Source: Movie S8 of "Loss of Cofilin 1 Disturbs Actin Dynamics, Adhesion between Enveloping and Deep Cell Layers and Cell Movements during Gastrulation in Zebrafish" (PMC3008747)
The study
The authors use antisense morpholinos to block translation of cofilin 1 (cfl1), an actin-severing and depolymerizing protein, in zebrafish embryos, and examine cell movements during gastrulation.

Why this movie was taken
It is part of a transplantation test of whether cofilin 1 acts within the moving cell itself. Donor embryos received tetramethylrhodamine-dextran (red, a label that fills the cell) plus a morpholino; their cells were moved at about the sphere stage into unlabelled hosts, which appear dark. By its caption, this movie shows cfl1 morpholino (tMO1) donor cells in an untreated wild-type host. The main text numbers the movies differently and would make S8 control-morpholino cells in a cfl1 morpholino host, so the treatment is not fully certain. Single confocal panel during gastrulation. The caption says 10 min at 15 s intervals, but the printed clock runs from 0 to 7 min 46 s, with about 61 distinct frames (roughly 8 s apart). Scale bar 25 µm.

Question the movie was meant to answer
What shape do the labelled donor cells have, what do their surfaces do over time, and how do they move in the host?

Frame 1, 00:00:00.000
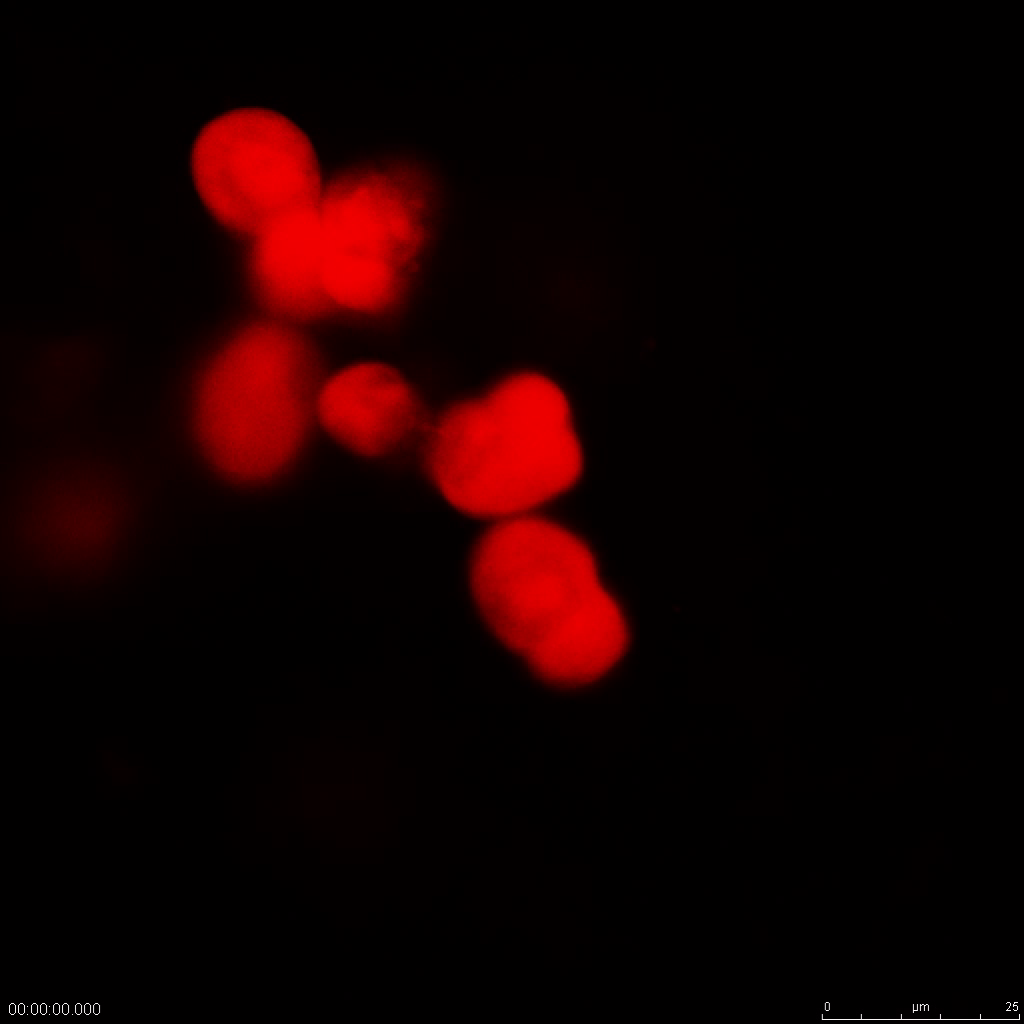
Donor cells carrying rhodamine-dextran sit among unlabelled host cells of a gastrulating zebrafish embryo, so the dark surroundings are probably packed tissue and extracellular spaces rather than a void. Gastrula cells normally migrate by pushing out actin-driven protrusions or pressure-driven blebs, gripping their neighbours through cadherins and contracting with myosin. Cofilin 1 severs and disassembles old actin filaments, which recycles monomers and keeps the cortex remodelling. Without it, filaments should accumulate, and the cortex may become poorly balanced or weakly attached to the membrane. Placing cofilin-depleted cells in a normal host asks whether the fault lies within the moving cell, although the donor treatment here is not fully certain.

At the start the donors are compact and mostly round to oval, about 12–20 µm across, without obvious elongation along a shared axis. They lie in a loose chain of small groups, several touching. Two of the groups carry broad, smooth, dextran-filled lobes, which could be large blebs or overlapping neighbours; only their behaviour over time can tell. One cell in the upper cluster has an uneven, granular edge, perhaps a folded or blebbing surface. A faint, thin strand reaches between the small central cell and the lobed one, possibly a fine protrusion. Dextran reports cytoplasm, so cortical actin itself is not visible.

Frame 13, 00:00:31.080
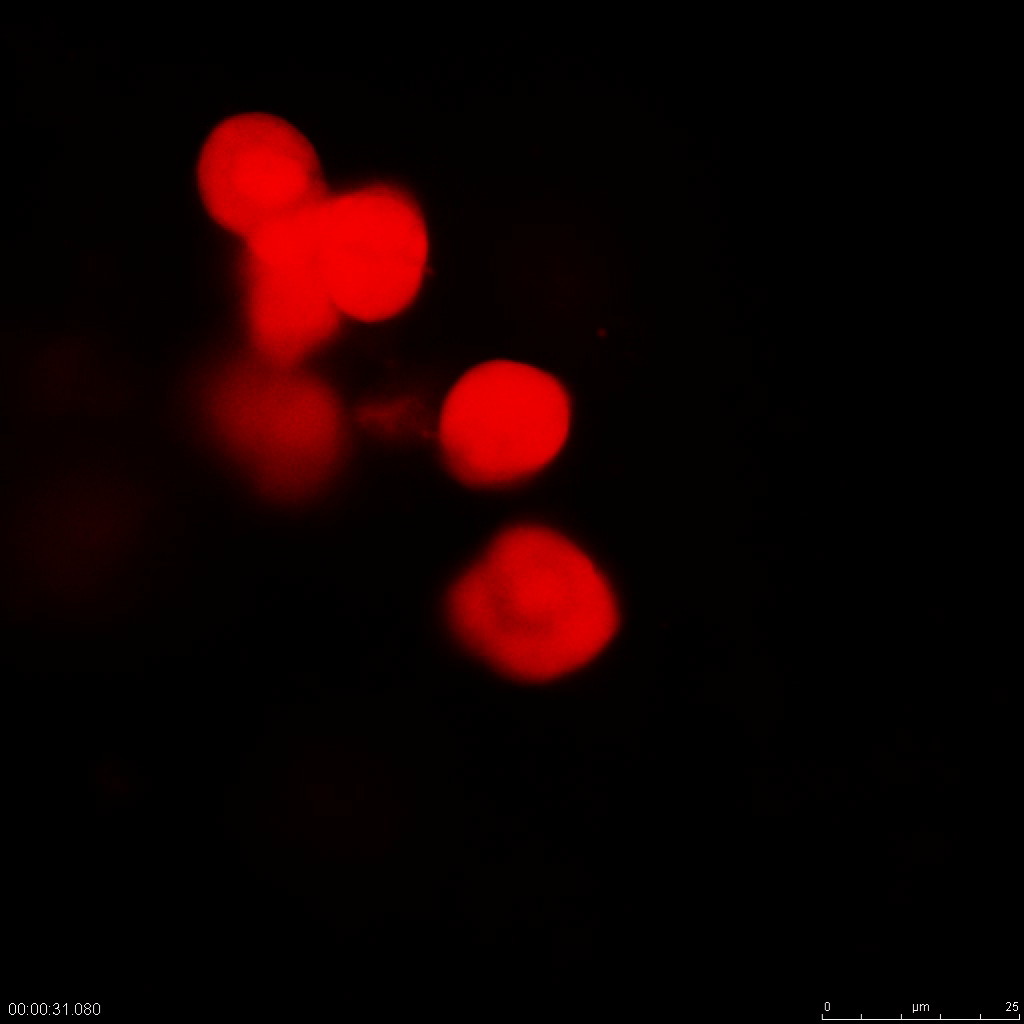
The donor cells are blebbing: pressure from the contractile cortex is probably driving cytoplasm into weakly held patches of membrane, and the cortex then regrows and pulls them in. Both lobed cells lose their lobes within about 16 s. One, lying between the cluster and the lowest cell, rounds up and lets go of its neighbour, while the lowest pushes a new bulge from its opposite flank by 23 s, which favours large blebs over overlapping neighbours.

In the upper cluster, a smooth lobe swells as the granular edge beside it disappears, consistent with dextran-filled cytoplasm flowing from a crumpled, retracting region into an expanding one. The inner cell of this cluster extends a taper about 6 µm toward the blurred donor below it. The small central "cell" shrinks to a faint remnant as that blurred donor bulges, so it may have been a retracting bleb of that neighbour, though it could also have left the focal plane. A fine strand persists.

The cell bodies shift only a few micrometres without shared direction. Such activity would fit a poorly balanced cortex after cofilin loss, but wild-type mesendoderm cells of the gastrula also bleb (PMC2994655).

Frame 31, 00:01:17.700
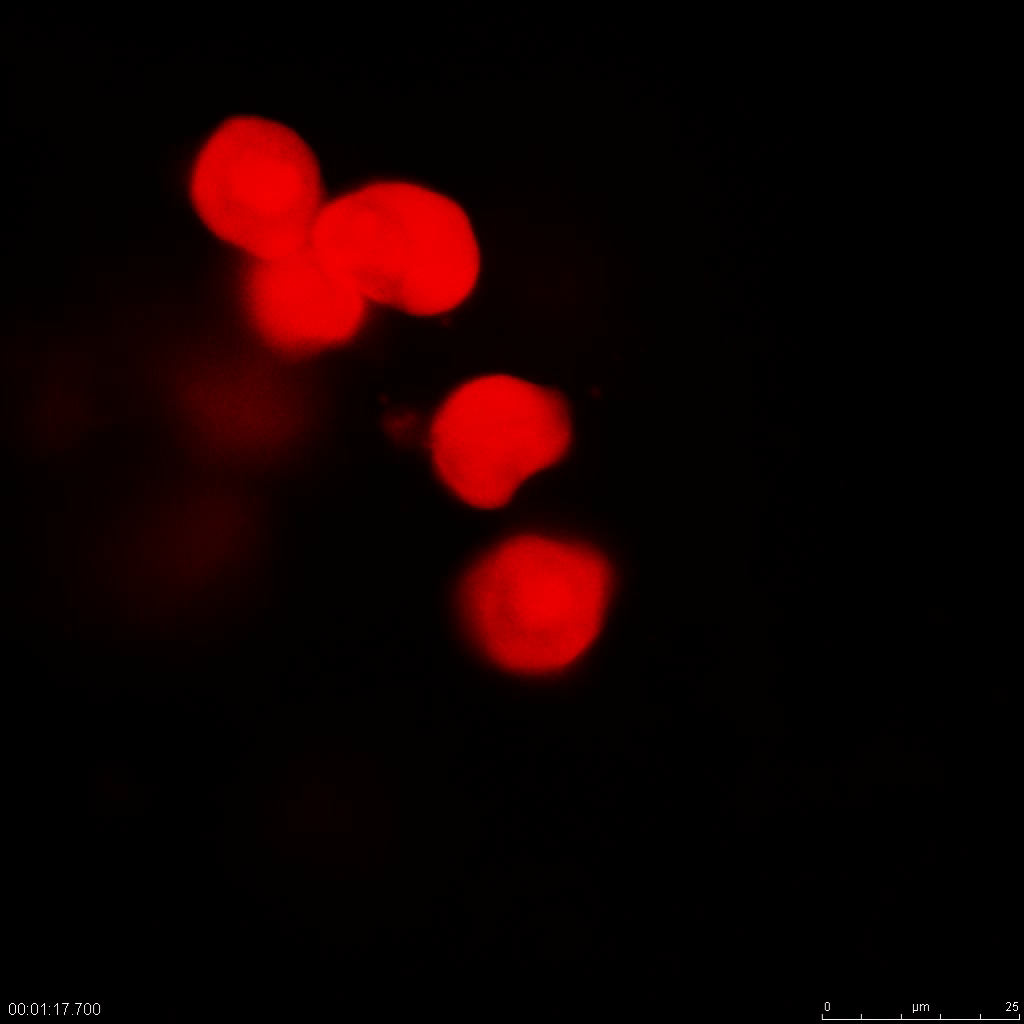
The donor cells keep blebbing, and pressure now pushes a large share of one cell's cytoplasm into a single bleb. In the upper cluster, a bud appears on the cell's outer flank by about 47 s. It then swells and spreads around that flank, stretching the cell from roughly 13 to 21 µm by 78 s. An arc between the old body and the new lobe probably marks the former cortex, which the membrane has peeled away from, although an emerging overlapping cell remains possible. The opposite side barely advances, so this expansion gives little net movement.

The middle cell holds a dimmer cap for about 40 s, then pushes out a second lobe with a notch between them. Its cortex may be yielding at more than one site. The tapered cluster cell rounds up, while the lowest cell loses its side bulge and starts another.

The small remnant stays beside the middle cell as the blurred neighbour fades, weakening my suggestion that it was that neighbour's bleb.

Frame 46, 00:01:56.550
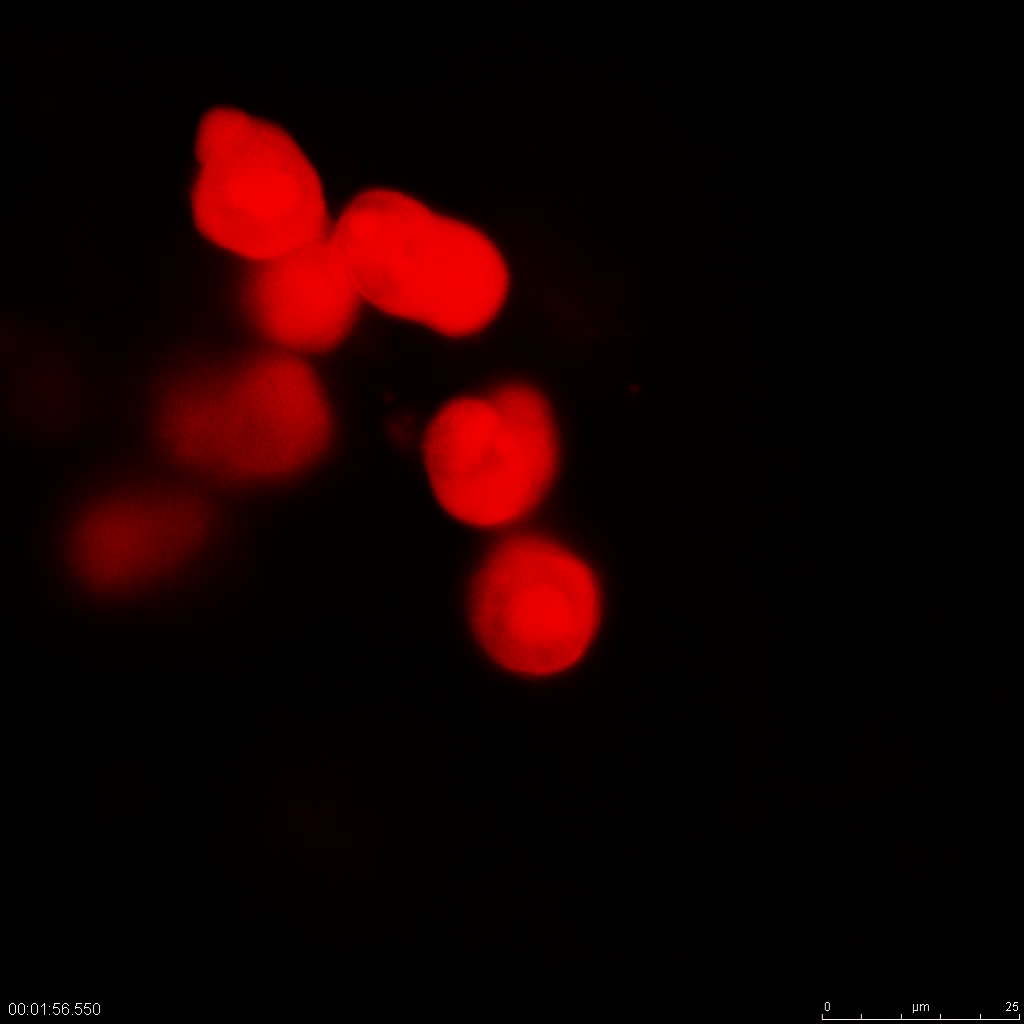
The donor cells are still cycling through blebs, with each cell on its own schedule. In the upper cluster, the strongly blebbing cell keeps pushing cytoplasm outward and becomes a two-lobed body about 25 µm long with a shallow waist. Its rear edge has now followed by roughly 3 µm, so I should soften my earlier view that this expansion gives little movement: some of the body is being carried along, though a retraction could still undo it. The waist may be cortex that resists or constricts as cytoplasm passes through.

The middle cell reaches toward the lowest cell as its side lobe withdraws, becomes a smooth oval by 101 s, then bulges again from that flank within about 8 s. That patch may be persistently weak. The previously quiet cluster cell buds at 109 s, while the lowest cell rounds up.

Two deeper or shallower donors brighten while the others stay sharp, so they are probably moving or bulging into the focal plane; one spreads toward the cluster.

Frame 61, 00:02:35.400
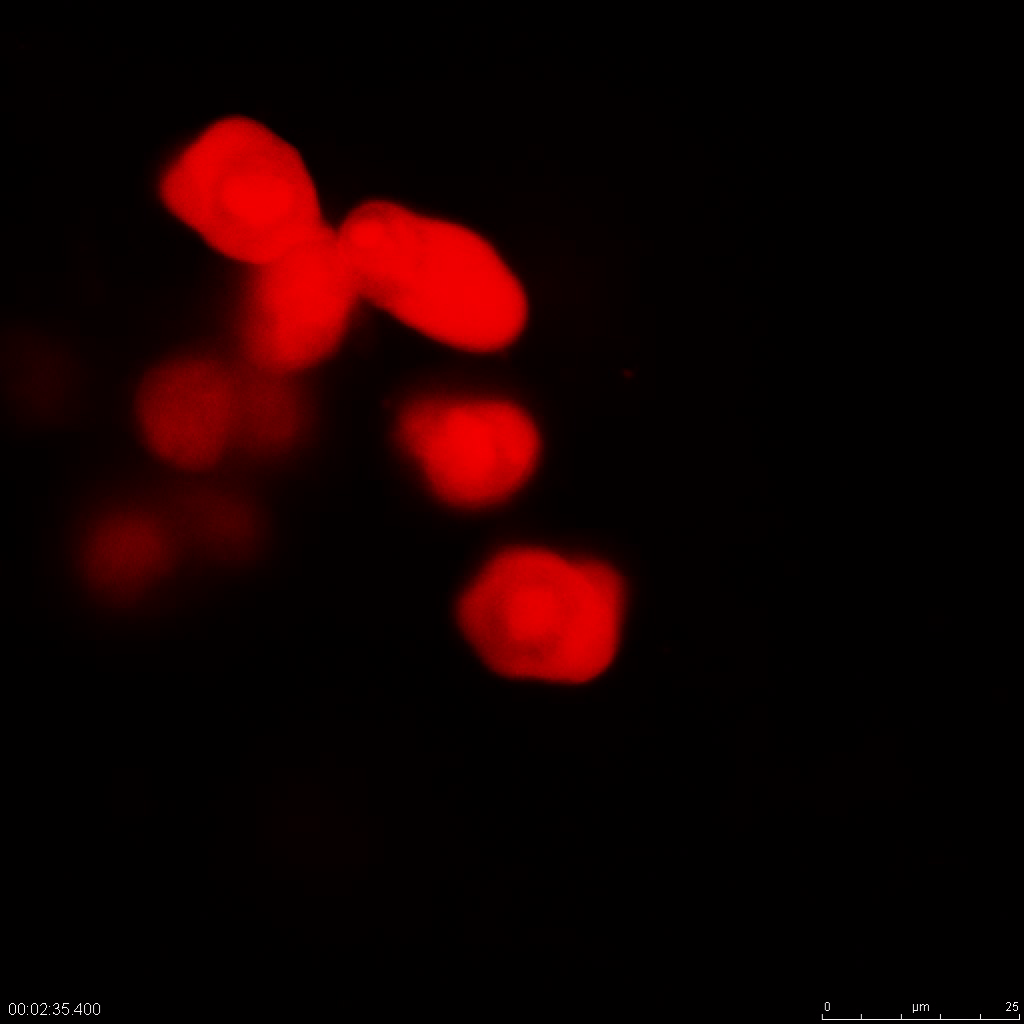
The donor cells are now sending blebs sideways around their surfaces. In the outermost cluster cell, the bud swells into a necked lobe by about 2:20, then broadens along the adjacent flank into a cap. The lowest cell does the same: a new bleb is distinct by 2:20 and has spread along its side by 2:35. Such travelling blebs resemble the "circus movements" known from isolated embryonic cells, with membrane probably peeling from the cortex ahead while new cortex forms behind. Both cell bodies stay almost in place.

The strongly blebbing cell instead holds one direction. Its front advances about 3 µm, its waist smooths out and its narrow rear barely follows, so cytoplasm is probably still draining forward.

The middle cell absorbs its old lobe, separates from the lowest cell and bulges where the small remnant lay, so that remnant may have been its own out-of-focus protrusion. The deeper or shallower donor resolves into two lobes; the one toward the cluster fades, so its earlier spread was not sustained.

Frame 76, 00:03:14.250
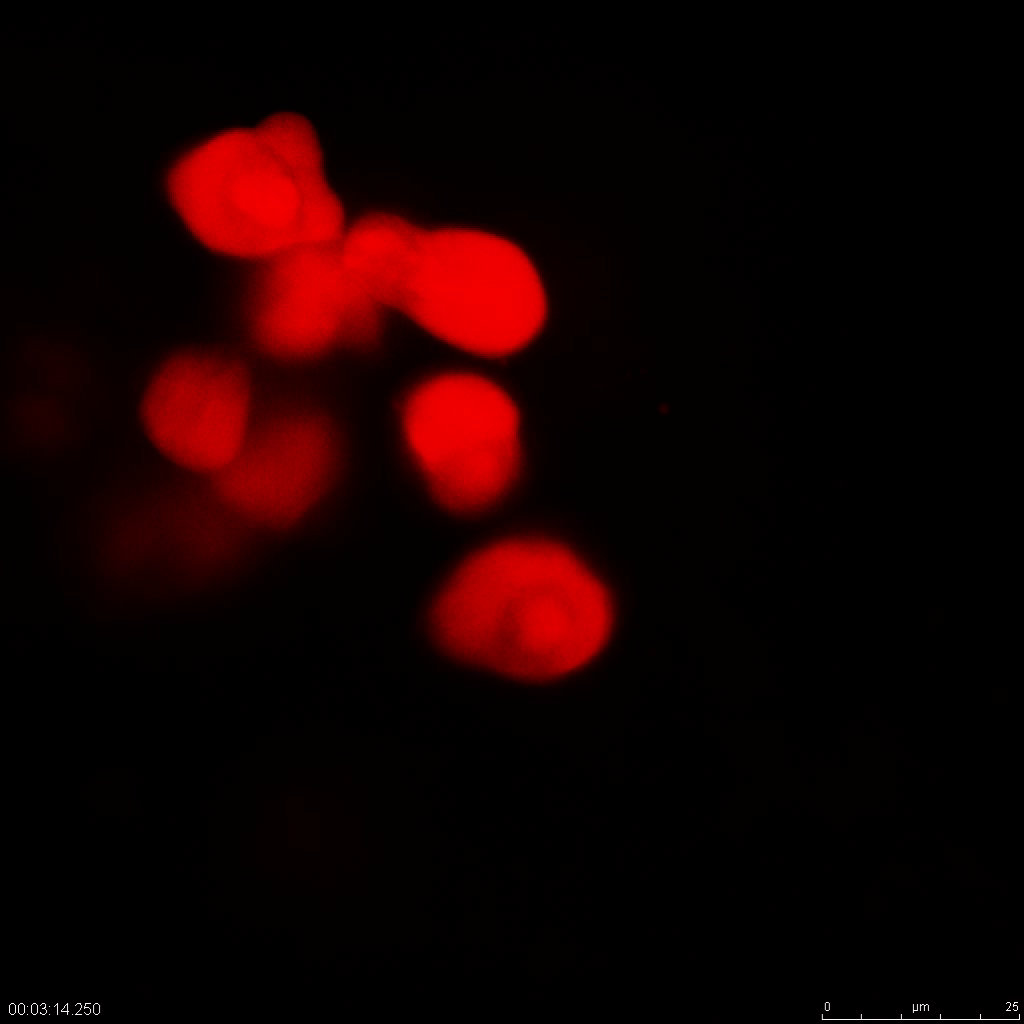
The donor cells keep converting cortical pressure into blebs, but only some of these blebs carry the cell body along. In the middle cell, the bulge on the flank that held the small remnant becomes a distinct bud by 2:43, then grows within about 16 s until it rivals the body. By 3:14 it holds the brighter share of the dextran, while the old body is a smaller, dimmer lobe behind a sharp notch. The front gains about 3 µm but the rear stays put, so this is cytoplasm transfer rather than full translocation. The strongly blebbing cell does likewise: its front swells and advances about 2 µm, leaving a narrow, dimming rear at the cluster, perhaps held there by adhesion.

The lowest cell strengthens the circus-movement reading. As its old flank bleb is absorbed, another rises at 2:51 and sweeps around to the opposite flank by 3:14, yet the round interior structure, probably the nucleus, barely shifts. The outermost cluster cell similarly absorbs its cap and blebs elsewhere. These blebs cost remodelling without moving the cells far.

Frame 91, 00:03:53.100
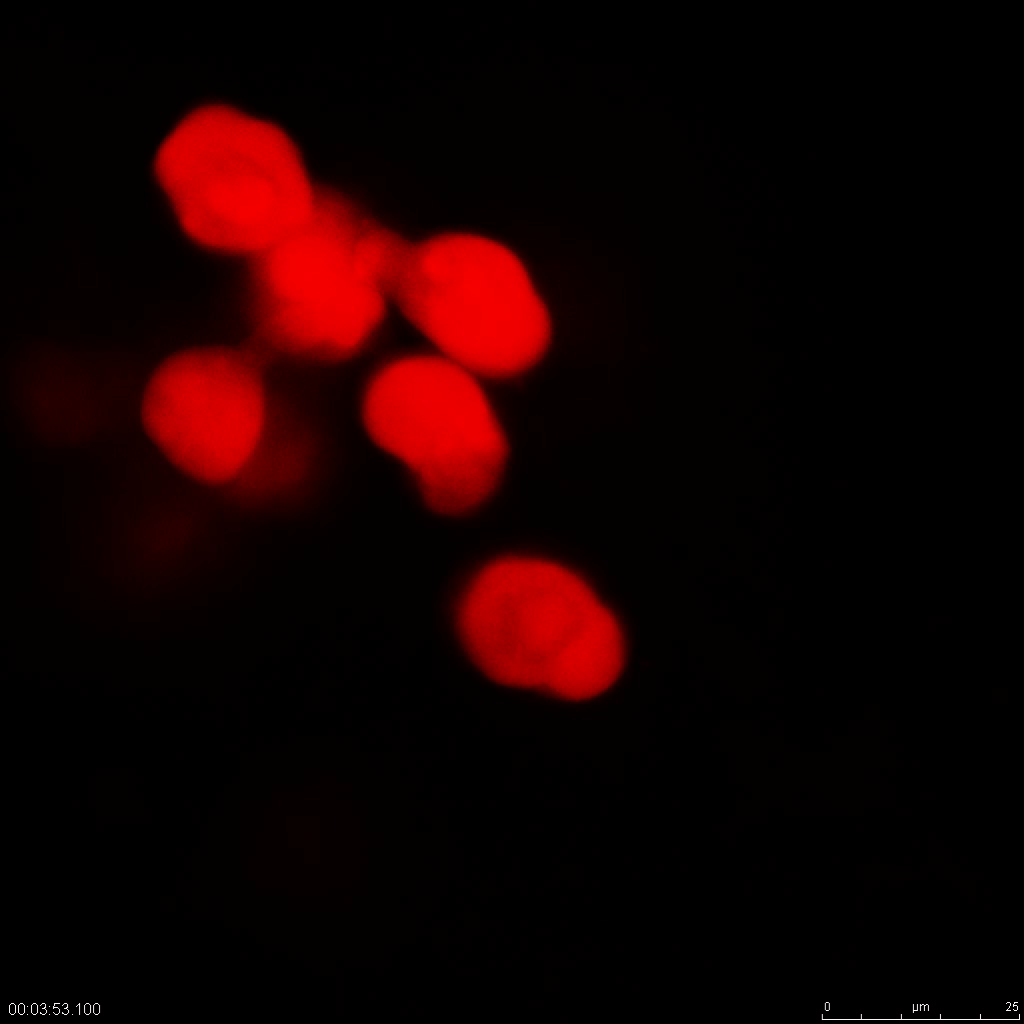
The middle cell is using one large bleb to move most of its cytoplasm, but it has not yet retracted its rear. Its front first points toward the strongly blebbing cell, then swings sideways and gains about 5 µm in a single burst between 3:30 and 3:38, after which it slows and nearly stalls. This burst-then-pause suggests a patch of membrane gave way and was then re-stiffened by new cortex. The neighbour it now abuts may have deflected it.

The inner cluster cell joins in. It turns dim and lumpy by 3:30, then within 8 s becomes sharply brighter, with a granular lobed edge toward the strongly blebbing cell. Cytoplasm has probably surged into this part of the cell, though its body may instead have risen into focus. The strongly blebbing cell advances another 2–3 µm while its rear link to the cluster thins and dims, probably by draining, though it may also be leaving focus.

The lowest cell absorbs its flank bleb over about 25 s, becomes nearly round, then throws a new bleb from the opposite side within about 8 s. An arc, probably old cortex, separates bleb from body, and the nucleus-like structure stays put. The outermost cluster cell sends buds around its outer edge and then smooths; its interior structure also shifts about 2 µm outward, so its blebbing is not always futile.

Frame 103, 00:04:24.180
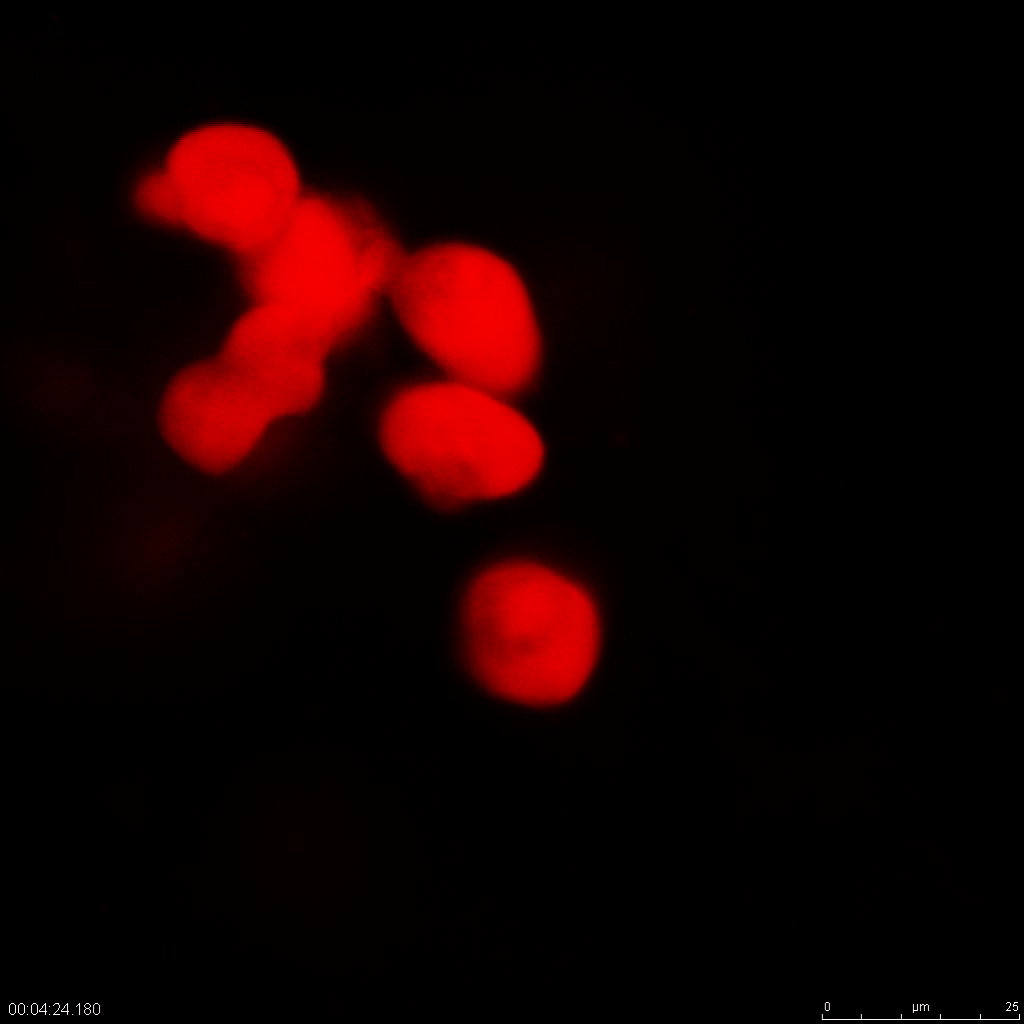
The donor next to the cluster, which lay partly out of focus earlier, now pushes a large share of its cytoplasm into one bleb. A bud rises at 4:00 where a faint strand reached toward the cluster, nearly bridges the gap by 4:08, then spreads along the flank to rival the body by 4:24. The sharp body dims by about a tenth as this bleb fills, so it is probably the main source of the cytoplasm. A blurred lobe on its other side was already faint by 4:00, before the bleb grew, so that lobe is unlikely to have emptied directly into it. A second cell coming into focus remains possible.

The middle cell changes direction: its front falls back 2–3 µm while its side bulges about 5 µm, mostly after 4:08. Its dim former body is nearly absorbed, so the earlier burst redistributed cytoplasm more than it moved the cell. The strongly blebbing cell smooths and presses against it, perhaps deflecting it.

The lowest cell's bleb broadens, then is absorbed, leaving it round and in place. The outermost cell rounds up, then throws a necked bud away from the cluster.

